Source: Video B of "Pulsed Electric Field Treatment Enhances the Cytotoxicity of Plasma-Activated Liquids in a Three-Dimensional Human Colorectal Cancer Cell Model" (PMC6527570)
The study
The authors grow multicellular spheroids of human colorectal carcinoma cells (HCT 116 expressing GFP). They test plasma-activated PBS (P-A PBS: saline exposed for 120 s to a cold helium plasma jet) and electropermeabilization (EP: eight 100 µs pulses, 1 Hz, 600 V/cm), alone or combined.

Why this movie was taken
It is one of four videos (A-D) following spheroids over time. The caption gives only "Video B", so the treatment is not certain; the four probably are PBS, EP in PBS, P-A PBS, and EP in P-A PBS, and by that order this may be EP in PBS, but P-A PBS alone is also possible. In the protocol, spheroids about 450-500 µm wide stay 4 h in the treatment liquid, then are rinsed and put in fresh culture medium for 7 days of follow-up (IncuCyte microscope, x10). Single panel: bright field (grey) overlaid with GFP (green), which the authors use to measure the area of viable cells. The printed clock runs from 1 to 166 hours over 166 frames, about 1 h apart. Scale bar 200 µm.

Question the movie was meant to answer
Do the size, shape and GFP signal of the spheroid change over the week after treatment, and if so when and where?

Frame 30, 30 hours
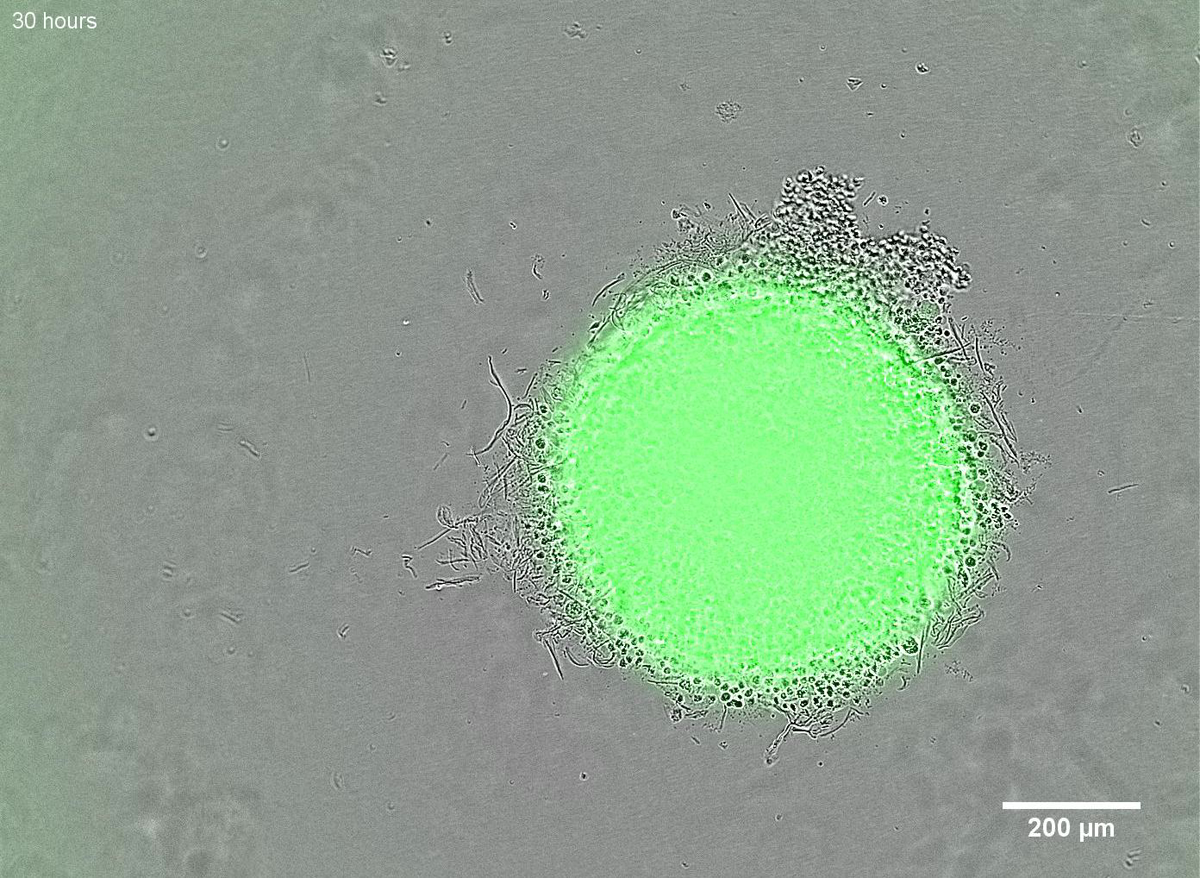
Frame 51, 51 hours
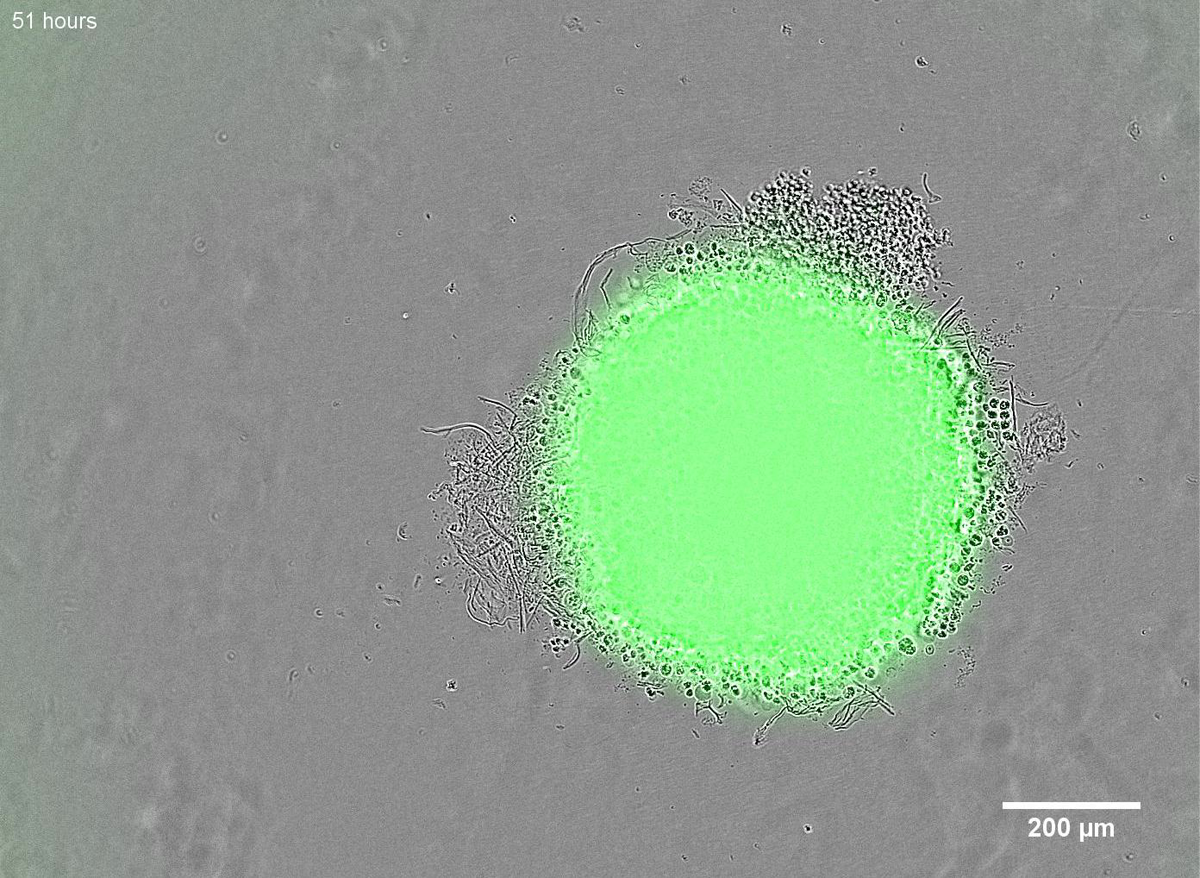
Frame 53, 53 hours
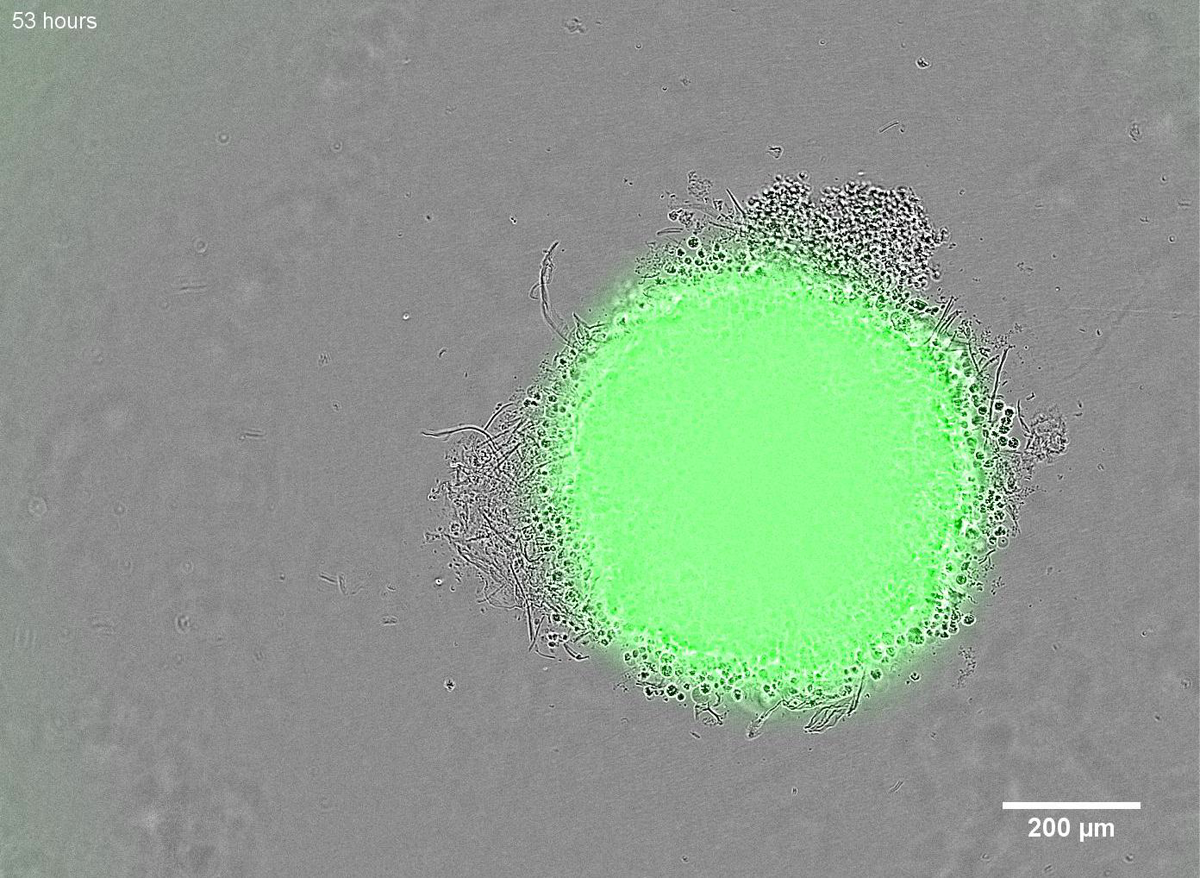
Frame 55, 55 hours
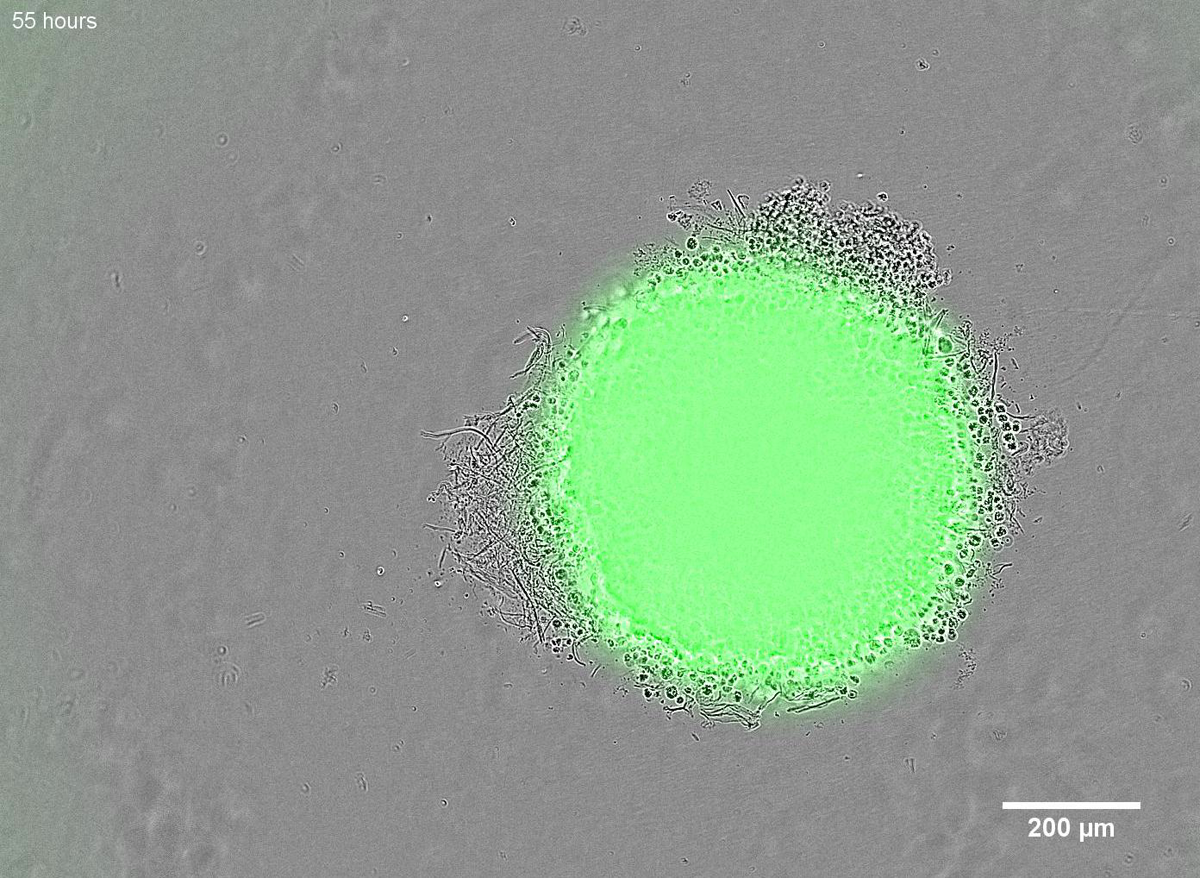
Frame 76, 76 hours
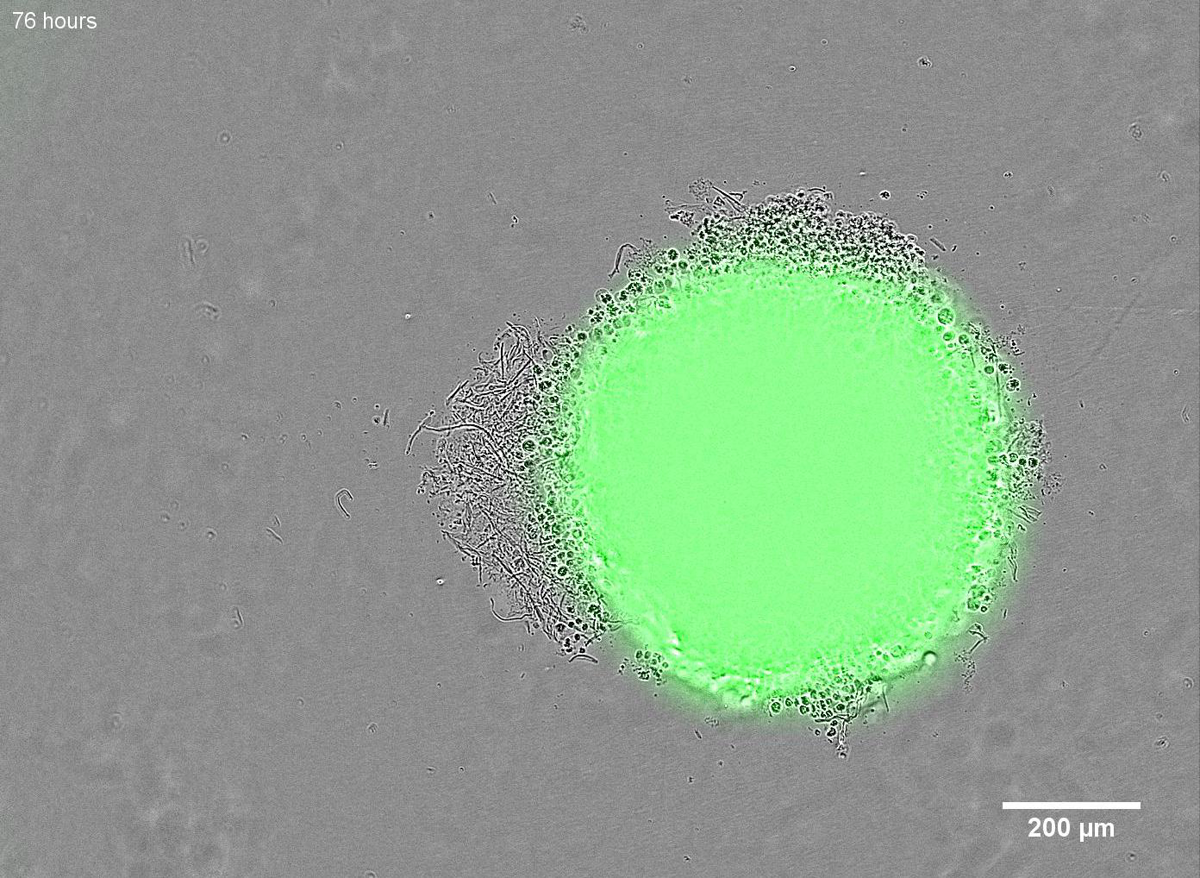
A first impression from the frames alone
Unusually large round bodies recur at the surface and become more conspicuous late: possible electrofused or polyploid giant cells. Seen: round bodies about 30-40 µm wide, roughly twice their neighbours' width. Some hold GFP, and many have granular or vesicle-like contents. A pair stands beside the clump from about 29 h. Several stand out on the fibre-side rim at 128-141 h, and large refractile rounded bodies remain on the rim after stripping at 142 h. Known: electric pulses applied to touching cells can fuse them, and stressed carcinoma cells can become polyploid by failed division. Inference: if Video B is EP, a tightly packed spheroid is a favourable setting for electrofusion, which would give large cells with intact membranes and GFP at the surface. Swollen dying cells, entotic cell-in-cell structures or tight groups would look the same, and continuity between early and late bodies cannot be shown.

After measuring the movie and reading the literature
Big round surface cells also appear without pulses
Large round bodies, about 30-40 µm wide, do sit on the surface of the electrically pulsed tumour ball, but similar-sized ones sit on the one untreated ball too, so the pulses are not needed to make them; whether pulses make more of them, and what the bodies are, is untested.

What could not be tested comes first. There is no membrane, DNA or death stain in these movies, one spheroid per condition, and no working count. Fusion, polyploidy and death are therefore all inferences. What can be tested is whether large bodies need the pulses.

The supplement names Video B as EP in PBS and Video A as untreated. Large round bodies are really present in B; I fitted six, about 29-42 µm wide. The clearest is absent at 127 h and full size at 128 h, so it probably moved into view. Its closed bright ring stays at 35 µm for eight hourly frames, with green inside above the local halo. An early pair by the dead-cell clump also holds green, but its granular member is elongated and looks multi-part.

Untreated Video A has four hand-picked large bodies in four frames: 38, 29, 29 and roughly 40 µm. The pulses are thus not needed. The first reader set equal frequency in untreated spheroids as the refuting test; that was not met or failed, because both automatic counters marked ordinary rim texture and disagreed in direction.

Several measurements go against a simple 'same bodies' reading. Only one of four in A has GFP above its surroundings, against four of six in B, one of them from a poor fit. By eye B has more at 142 h. At 29 and 46 h I saw no match for the early pair in A. Focus, contact with the saturated spheroid and hand-picking could each produce this, and so could a real effect.

The fate of the best body hints at death. Its GFP excess, 11-15 units for ten frames, is 8, 1, 7 and 4 in the last four, and the ring narrows from 38 to about 31-32 µm. But the fall is uneven and the ring stays nearly closed. I read it as a swollen cell beginning to fail; this is one body.

Fusion remains unlikely. In the nearest pulse study I opened, the same train gave 1% fusion in isotonic buffer at 1.4 kV/cm, against 0.6 kV/cm here, though in other cells. HCT 116 is reported to form giant cells under chemical stress (abstracts only).

The source passages and Figs 2, 3 and 7 do not mention such bodies after EP alone; large moribund cells are described for the dual treatment. Figs 1, 4, 5, 6 and 8 were not opened. Verdict: the bodies are confirmed in B, the electrofusion reading is not supported, and an ordinary explanation is most likely. Two-colour spheroids with DNA and death dyes would decide.

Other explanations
Electrofused cells (about 6%). Tests needed: two-colour spheroids, nuclear stain, counts in several spheroids; none can be run on these movies. For: B is EP in PBS; 600 V/cm permeabilises the spheroid; the early GFP-bearing pair, about 30 h in, has no match seen in A at 29-46 h. Against: 4 large bodies in untreated A; in PMC11584437 the same 8 x 100 µs train gave 1% fusion in isotonic buffer at 1.4 kV/cm, more than twice this field, though in another cell system; close packing here could raise the yield. Body 1's late appearance (128 h) does not bear on the early pair.
Spontaneous or stress polyploid giant cells (about 16%). For: 35 µm, GFP-holding, stable for about 10 h; HCT 116 makes giant cells under CoCl2 or arsenic (abstracts). Against: nuclei not visible.
Cell-in-cell structures or tight clusters (about 12%). For: the elongated, multi-part look of the early granular body. Against: body 1 has one almost perfect circular outline.
Optical artefact (about 1% for body 1): the ring and inner GFP persist over 10 hourly frames.

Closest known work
Nearest opened: PMC6527570 (source, opened in part). Same spheroids; large moribund peripheral cells after dual treatment at 1 h. Left as new: only that 30-40 µm round bodies are visible days later on EP-only and untreated spheroids, a descriptive detail.
PMC11584437 (opened, passages): same 8 x 100 µs, 1 Hz train; fusion 1% isotonic at 1.4 kV/cm, 8% hypotonic at 1.2 kV/cm; differs in cells, buffer, field and stain-based scoring.
PMC8523995 and PMC13573303 (search abstracts only, not opened): HCT 116 polyploid giant cells after arsenic trioxide or CoCl2; no pulses.
PMC5687732 (abstract opening only, not opened): 5-FU and integrity of HCT116 spheroids.
PMC7563411 (summary only, not opened): entosis review.

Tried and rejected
Two automatic circle counters (gradient voting; ring completeness) mark ordinary rim texture. At 142 h they give 47 'large' in B v 53 in A, and 82 v 63: opposite directions. The first misses obvious bodies in B. They say nothing for or against enrichment.
Rim strips served only for comparison by eye; the B 34 h strip is badly aligned.
Discarded fits: main 30 and 36 h, body 2 at 140-141 h, Video C 166 h, the Video A 109 h dome.
B before 142 h against A after 69 h is confounded: B is focused on debris at the plate, A on the equator.
Dropped on re-check: that body 1 lost all its GFP within an hour, and that bodies in A and B look the same.

